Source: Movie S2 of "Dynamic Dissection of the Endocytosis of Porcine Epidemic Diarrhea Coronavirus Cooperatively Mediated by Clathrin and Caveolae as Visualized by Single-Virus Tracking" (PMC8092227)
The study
The authors track single fluorescently labelled PEDV particles in living Vero CCL81 (monkey kidney) cells, together with markers of the endocytic machinery, to test which routes the virus uses to get into cells.

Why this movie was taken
It is part of the test of the caveolae route. Cells were transfected 24 h earlier with caveolin-1 fused to mKO2 (Cav1-mKO2, shown in green), which labels caveolae structures. PEDV is labelled in its envelope with the lipophilic dye DiD (red). Virus was added at a multiplicity of infection of 50, held at 4°C for 30 min to synchronise infection, then imaged at 37°C, apparently by confocal microscopy (60x oil objective). Frames were deconvolved and smoothed. The two panels, a and b, are two separate examples. No clock or scale bar is visible in the frames supplied, and the frame interval is not stated.

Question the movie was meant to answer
How do individual virus particles move over time, and what, if any, relation do they have to the caveolin-1 signal?

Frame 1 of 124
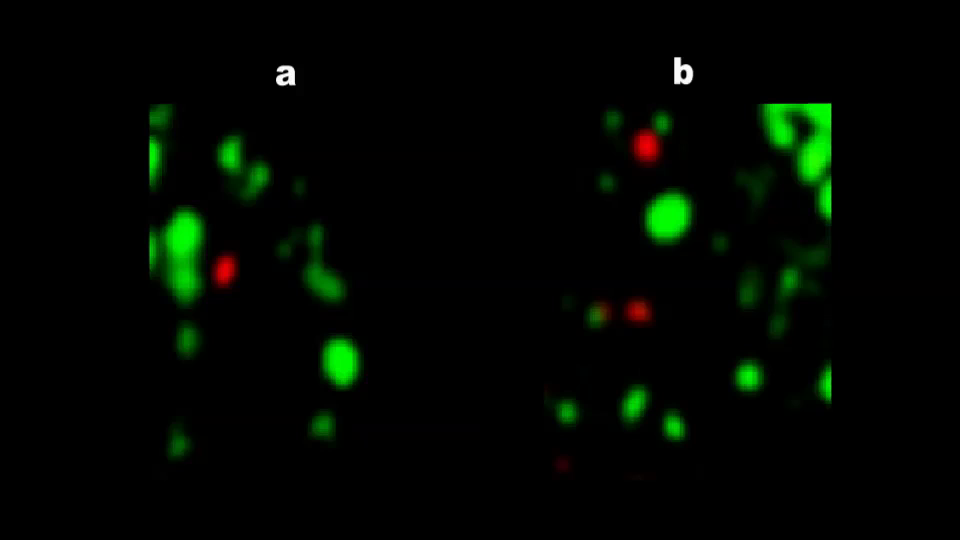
Caveolae are small, cholesterol-rich pits, typically 60-80 nm across, built on the plasma membrane by caveolin-1 and cavins. Most stay anchored at the surface, but some pinch off with the help of dynamin and carry cargo toward endosomes. A coronavirus is often wider than a standard caveola, so using this route would probably require a caveola to enlarge or several to merge. The cold step lets PEDV bind while blocking endocytosis; warming restores membrane traffic. If caveolae take the virus in, a particle should meet a Cav1-mKO2 structure, stay with it and move with it. A chance encounter should be brief.

At this point the particles are mostly separate from caveolin-1. In a, one DiD-labelled virion lies beside a large, elongated Cav1 structure with a clear gap between them. In b, one virion lies just against a small Cav1 spot, another is free, and a dimmer one partly overlaps a faint Cav1 spot, the only candidate association so far. Cav1 forms separate spots of very different sizes; the largest are far too big to be single caveolae and are probably clusters or caveolin-loaded endosomes, which overexpression can promote. A still frame cannot tell shared membrane from mere proximity, nor whether any virion is already inside the cell.

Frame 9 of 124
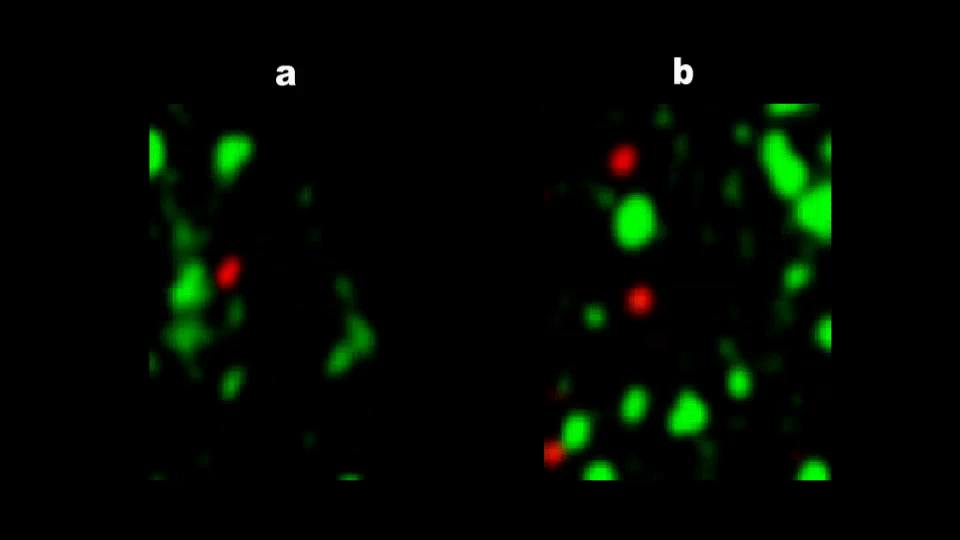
The virions and caveolin-1 structures are moving independently. In a, the Cav1 structures reshape and move about, and the large round one travels several times its own width, while the virion barely shifts. Small Cav1 spots come close to the virion, but none carries it off. It is probably still tethered to a receptor or attachment factor at the surface, though it could also sit in a stationary compartment that lacks Cav1.

In b, the middle virion also holds its position while the large Cav1 body drifts past. The earlier candidate pair has come apart: the Cav1 spot remains but has lost its DiD signal, so that overlap was probably chance. Near the lower edge, another virion briefly overlapped a Cav1 body and is no longer there with it. That is too short to show uptake, although the virion may simply have left the focal plane. Other virions appear and fade, probably by moving in depth, so their identities are uncertain. So far this looks like chance encounters more than caveolar capture.

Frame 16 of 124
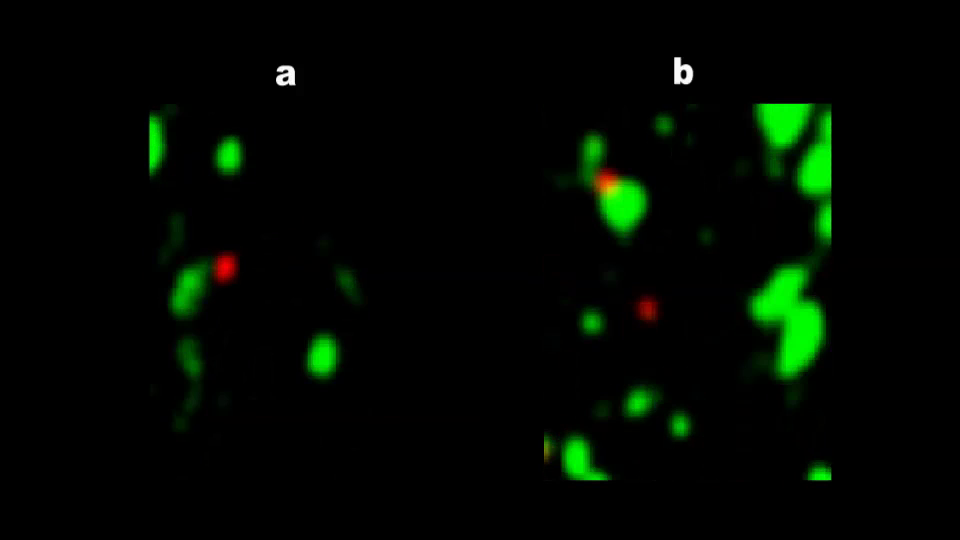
In b, a PEDV particle has made the first clear contact with caveolin-1. The upper virion stays apart from the large Cav1 body at first, then abruptly crosses the gap and overlaps its rim. The virion covers most of that distance while the Cav1 body shifts only slightly, so the virus came to the structure. It may have diffused along the membrane on its receptor, or it may already be inside a vesicle.

The contact persists, but the virion slides around the rim and now sits between the body and a smaller Cav1 structure, to which the body was joined by a thin Cav1 bridge. They are not yet travelling as one unit, so docking is plausible but uptake is unproven. My leaning toward chance encounters is now less secure for this virion.

The middle virion remains free and dims, probably by leaving focus. In a, neighbouring Cav1 structures rearrange and one almost touches the virion, which still barely moves.

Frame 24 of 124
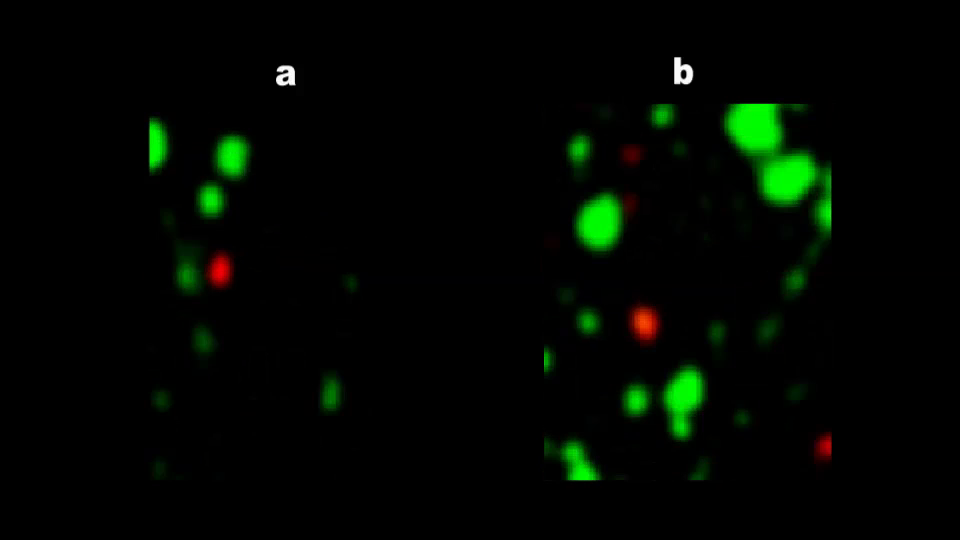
The docking in b does not last, so it now looks more like a transient encounter than capture. The upper virion stays on the rim of the large Cav1 body at first, then its bright DiD signal disappears from there while the body persists. Soon afterwards a small Cav1 structure nearby briefly carries some DiD, and faint DiD spots lie beside the body; any of these could be the same virion, but the link is uncertain. It may have detached, been handed to the smaller structure or moved out of focus. DiD in the large Cav1 body at the upper edge is also brief.

The middle virion brightens again in nearly the same place, supporting its earlier dimming as a small move in depth. Its signal now includes a weak, fluctuating Cav1 component. This could be a little caveolin gathering at a stationary virion, but channel overlap could produce it too, so persistence is the test.

In a, Cav1 structures come and go beside the virion, which remains separate and almost still, consistent with tethering.

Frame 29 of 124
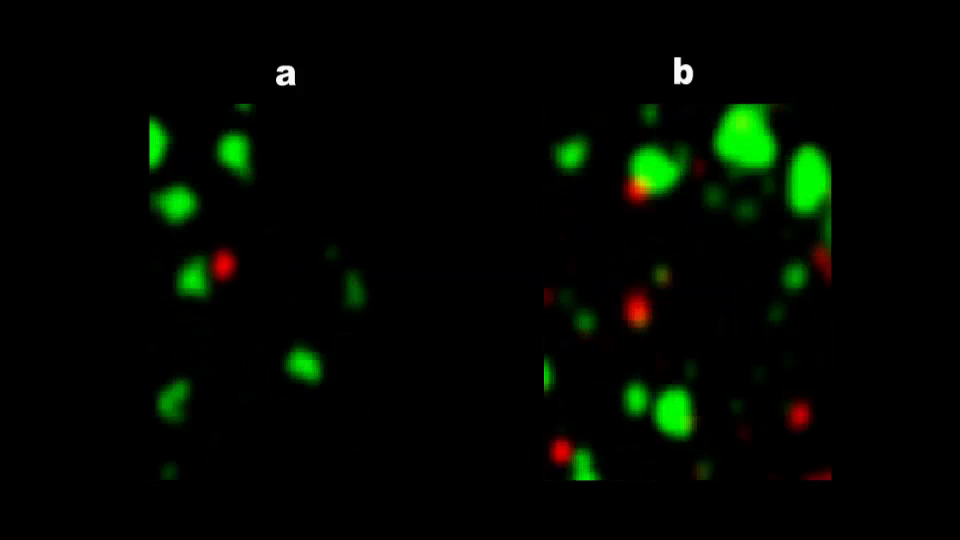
A PEDV particle in b is again in contact with a large Cav1 body, though this may not be the same body. A body of the same size now lies about two of its own widths away, beyond the place where faint DiD spots lay, and a bright virion sits on its rim. As the body drifts back a little, the virion shifts roughly with it and overlaps it more. This could be early tethering, although a short shared step is not co-transport. If this is the upper virion, I called the docking transient too soon; it may only have left focus, but its identity is uncertain.

The middle virion still carries weak Cav1 signal, now concentrated toward one edge. That favours a small adjoining caveolin structure over simple channel overlap, though motion between channel exposures could also offset the signals. DiD in a small Cav1 structure near the upper side is gone again by the end, another brief coincidence.

In a, a neighbouring Cav1 structure brightens, compacts and nearly abuts the virion, which stays almost still without merging.

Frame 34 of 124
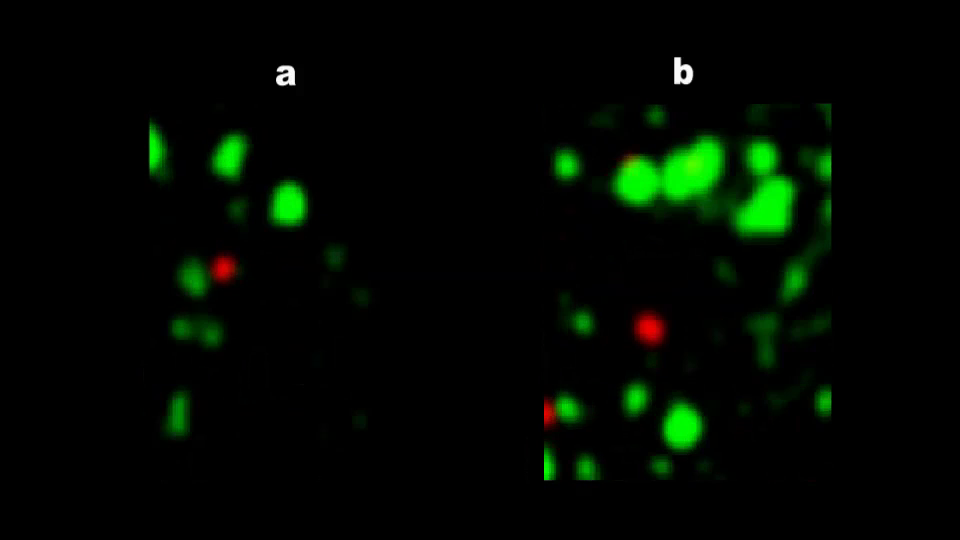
The upper virion in b stays in contact with its Cav1 body but moves around it, from the lower side past the flank to the opposite rim. As the Cav1 body drifts one way, the virion shifts the other, so this is prolonged contact rather than co-transport, weakening my suggestion of early tethering. Its DiD fades on the last rim, perhaps because it passes above or below the body or enters it; this plane cannot distinguish those. A second large Cav1 body moves in until the two almost touch, with a dim, compact DiD spot inside its outline. Equally bright Cav1 bodies nearby show none, so channel overlap is unlikely; a virion within the body, or stacked above or below it, fits better.

The middle virion shifts by nearly its own width, dims and brightens, and has lost its weak Cav1 signal, so it fails the persistence test. Its DiD is as bright as when it carried Cav1, so channel overlap cannot explain the earlier signal; chance proximity probably does.

In a, the virion barely moves while its Cav1 neighbour dims and partly recovers without merging. A large Cav1 structure, probably the same one throughout, travels several widths without carrying it along.

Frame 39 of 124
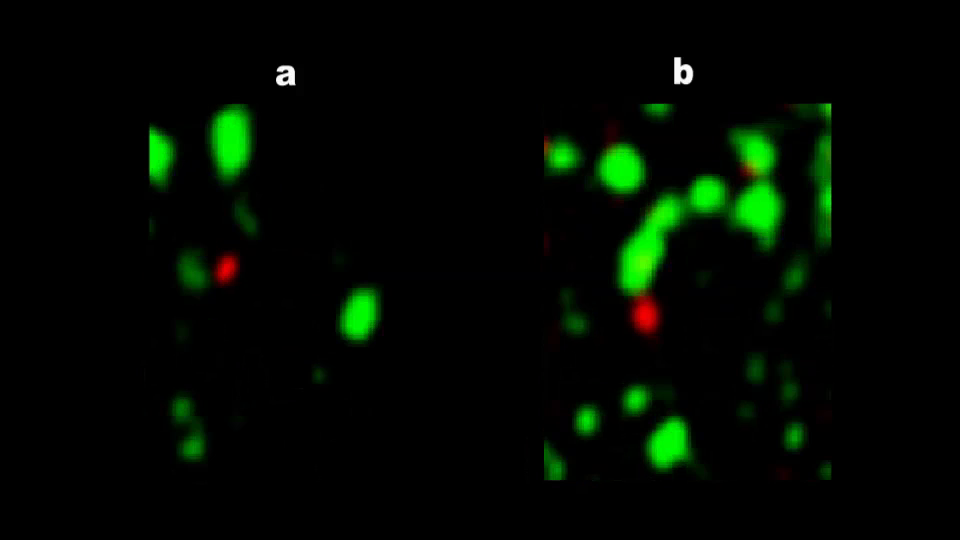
Caveolin-1 has now come to the middle virion in b, its first contact with a large Cav1 body. The virion first shifts slightly toward the cluster, then nearly stops while a neighbouring Cav1 body extends or moves down until its tip touches it. That body had briefly approached the body to its right; now an elongated, beaded Cav1 chain curves between the virion and the right-hand body. This is probably a caveolin-loaded endosome stretching or dividing, perhaps pulled along microtubules, though separate bodies lining up would look similar. The virion touches the end without being enclosed, so its own uptake is not shown.

A different DiD particle may be travelling inside that Cav1 structure. The second body's DiD first brightens and spills beyond its Cav1 edge; then a dimmer, compact DiD spot lies within the leading lobe of the chain, more than three virion widths from there. If it is the same particle, caveolin has carried it, but identity across one step is uncertain. DiD on the upper virion's Cav1 body returns at the rim, then almost vanishes.

In a, the virion stays almost still as its Cav1 neighbour dims, while a large Cav1 body, probably the same one, travels several widths without it.

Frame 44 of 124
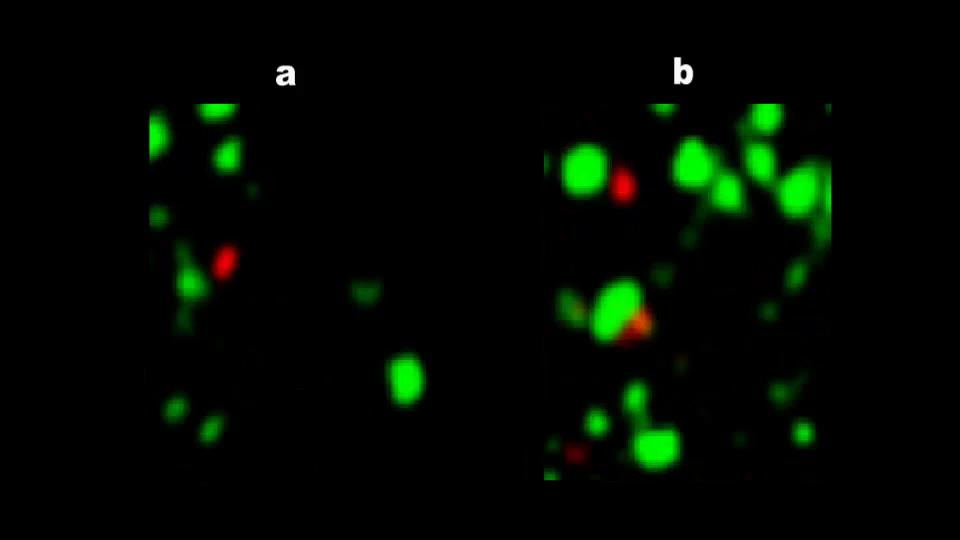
The middle PEDV particle in b has gone from touching its Cav1 body to partly overlapping it, while the upper one appears to come free. The Cav1 chain breaks into separate bodies, as expected if an endosome divided or if neighbours had only lined up. The lowest piece shortens and moves down alongside the middle virion, which barely shifts, so caveolin again comes to the virus. As it starts down, this piece still holds the faint DiD spot, so it may bring its own particle with it. DiD then spreads along that flank and mixes with Cav1. This is closer than before, but shared membrane, a second particle, stacking in depth and movement between exposures all remain possible.

DiD first lies on one rim of the upper Cav1 body; that body then moves away, and a bright virion appears on its opposite side across a narrow gap. If this is the same virion, its earlier fading was probably a focus change, and long contact did not lead to capture.

In a, the Cav1 neighbour brightens and lengthens without joining the almost still virion. The large Cav1 body keeps travelling, briefly with a trailing taper, perhaps because motors pull it.

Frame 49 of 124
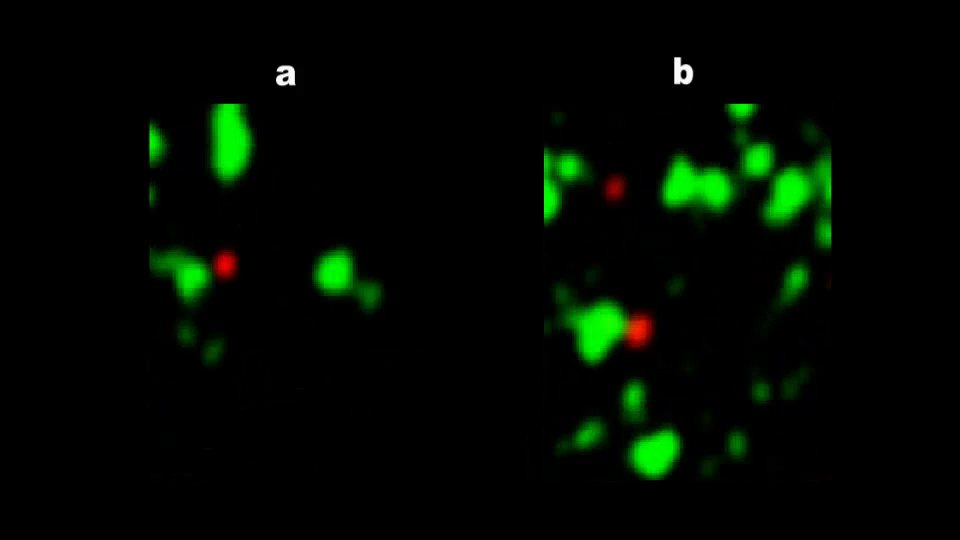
The deeper overlap between the middle PEDV particle in b and its Cav1 body does not become stable capture. DiD and caveolin-1 first mix more strongly at the body's edge, but the DiD there is longer than one virion, so a second particle within the body probably contributes. The body then shifts away by roughly half its width, leaving a compact virion that touches only its tip, while a faint DiD trace stays inside the body. The virion hardly moves, so something other than this Cav1 body is probably holding it, perhaps a surface receptor. A remaining attachment is possible, but engulfed cargo should have moved with the body.

The upper virion also stays nearly in place as its former Cav1 partner moves off, now with a wide gap between them. This strengthens the case that their long contact ended without uptake. Its dimming probably reflects a move in depth.

In a, the Cav1 neighbour shrinks, then expands almost to the virion, which remains still. The large travelling Cav1 body disappears before a similar one appears elsewhere, so my assumption that it is the same body is now less secure.

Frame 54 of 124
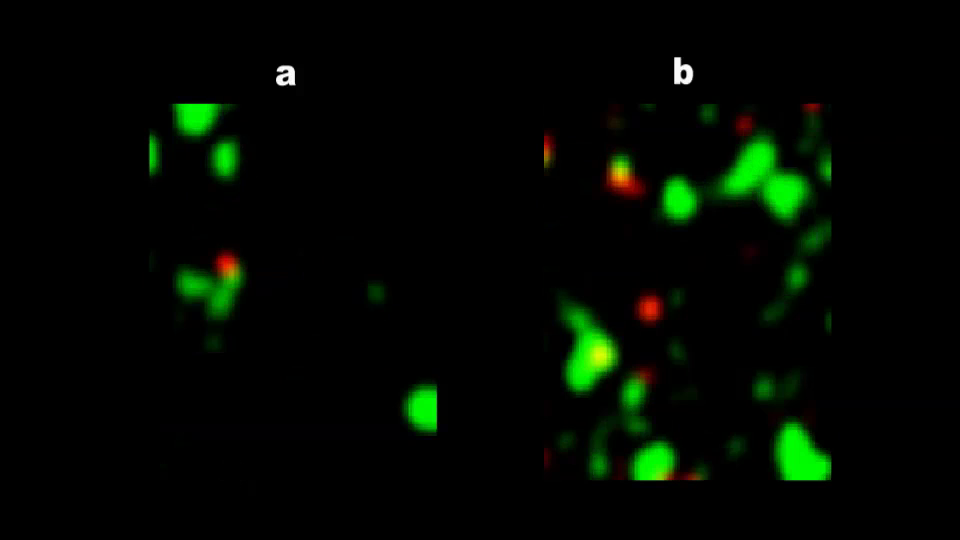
Caveolin-1 reaches the virion in a for the first time. The neighbouring Cav1 structures rearrange and extend until one touches its lower side, then an elongated one overlaps that edge. The virion hardly shifts, so caveolin again comes to a nearly stationary virus. This could be early docking or a caveolin-bearing tubule passing above or below it; persistence and shared movement are the test.

In b, the middle virion separates from its Cav1 body as the two move in opposite directions, which argues against the remaining attachment I allowed for. The body meanwhile shows a compact DiD spot again, strengthening inside its edge while the virion stays intact outside. This must be a second particle, probably the one seen in the body as it descended. Spot and body also shift together by about two-thirds of a virion width, so this is now the best candidate for virus held in a caveolin compartment, although depth is not resolved.

The upper virion, until now free, overlaps a small Cav1 spot, probably its former neighbour. Several other DiD spots appear together, perhaps through a focus change, so these new overlaps remain provisional.

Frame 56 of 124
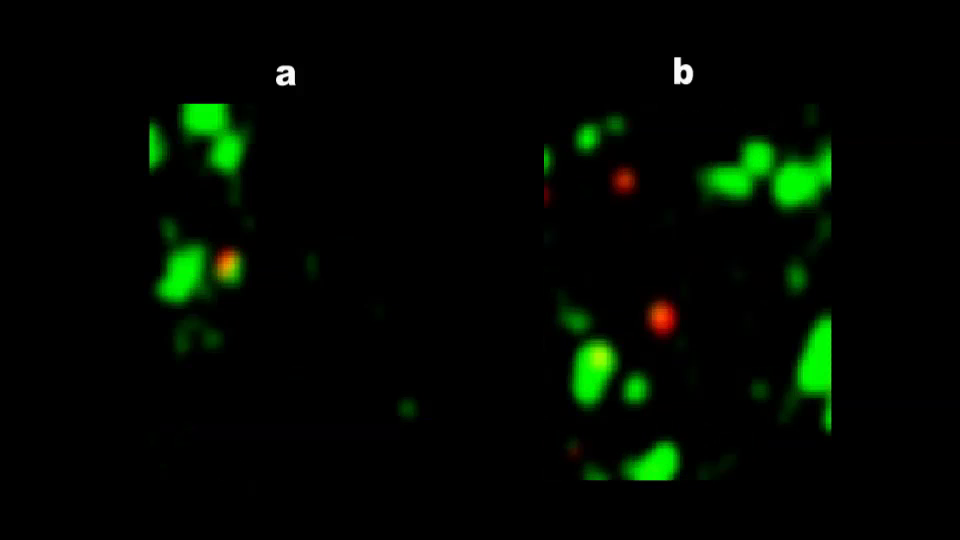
The virion in a now shares its place with a compact Cav1 spot, the closest association it has made. The neighbouring Cav1 structures regroup into a larger body to one side, separated by a narrow gap, while a small Cav1 patch stays with the almost still virion, overlapping much of its DiD. The patch may have pinched off the neighbour, or it may be a separate caveolin structure left behind when the neighbour drew back. Either way, Cav1 is no longer simply brushing past, although shared movement has not been tested.

In b, the compact DiD spot stays inside its Cav1 body even as the body's upper extension separates and the rest rounds up. That keeps it the best uptake candidate there, though it is weaker and the body has moved little. The upper virion loses its Cav1 overlap, and DiD vanishes from the small Cav1 structure below the middle virion, so both were brief. The middle virion drifts slightly farther from its former partner, still intact.

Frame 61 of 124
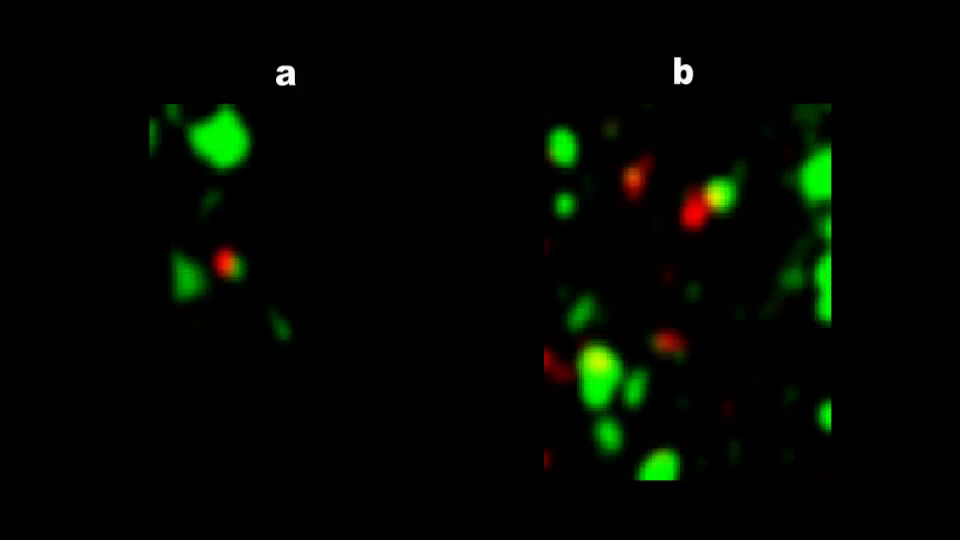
The compact DiD spot in b stays inside its Cav1 body and strengthens, so this is still the best uptake candidate there. Its persistence fits a virion held in a caveolin-bearing compartment, but the body hardly travels now, so nothing is added to the earlier shared step; stacking in depth could look the same.

A new pairing appears late: a bright, elongated DiD signal overlaps the rim of a round Cav1 body where the upper Cav1 cluster had extended, while the rest of the cluster shifts away. The upper virion brightens at the same time, and the middle one, nearly still at first, jumps about its own width and dims, with faint Cav1 at its edges. Such simultaneous changes suggest a focal shift, so the new pairing is only a contact, and the middle virion's identity is less certain.

In a, the Cav1 patch remains with the almost still virion but dims and sits more to one side, as the larger neighbour touches the virion and withdraws. This fits attachment beside the virion better than engulfment.

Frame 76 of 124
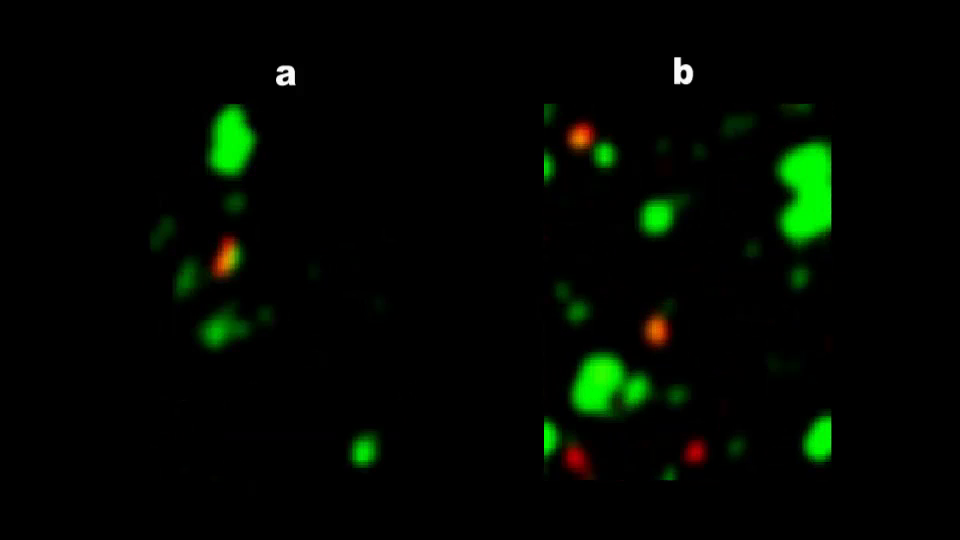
The middle virion in b now gains caveolin-1 over its whole body, the strongest virus-caveolin association so far. Small Cav1 structures first flank the bright virion, then Cav1 covers one edge, then the two signals coincide and hold at a similar level. They still coincide as the virion drifts by about half its width, only a slight hint of shared movement. Caveolin gathering at a virion held in place is what PEDV tracking in porcine intestinal cells reported before directed movement, and read there as a caveola forming at the virus (PMC12233901). A small caveolin-bearing vesicle docking would look the same here. A virion near the upper edge gains Cav1 at about the same time, so a shared imaging cause is possible, but two lower virions stay Cav1-free, arguing against general channel overlap.

The other candidate, the DiD spot inside the large Cav1 body, persists for most of this stretch with fluctuating strength, then nearly vanishes, probably through a move in depth. The late pairing is gone, with its Cav1 body persisting alone, so it was a brief contact.

In a, the virion stays almost still while its Cav1 patch fades, then returns along the side away from the larger neighbour, fitting repeated contact or an attached patch better than engulfment.

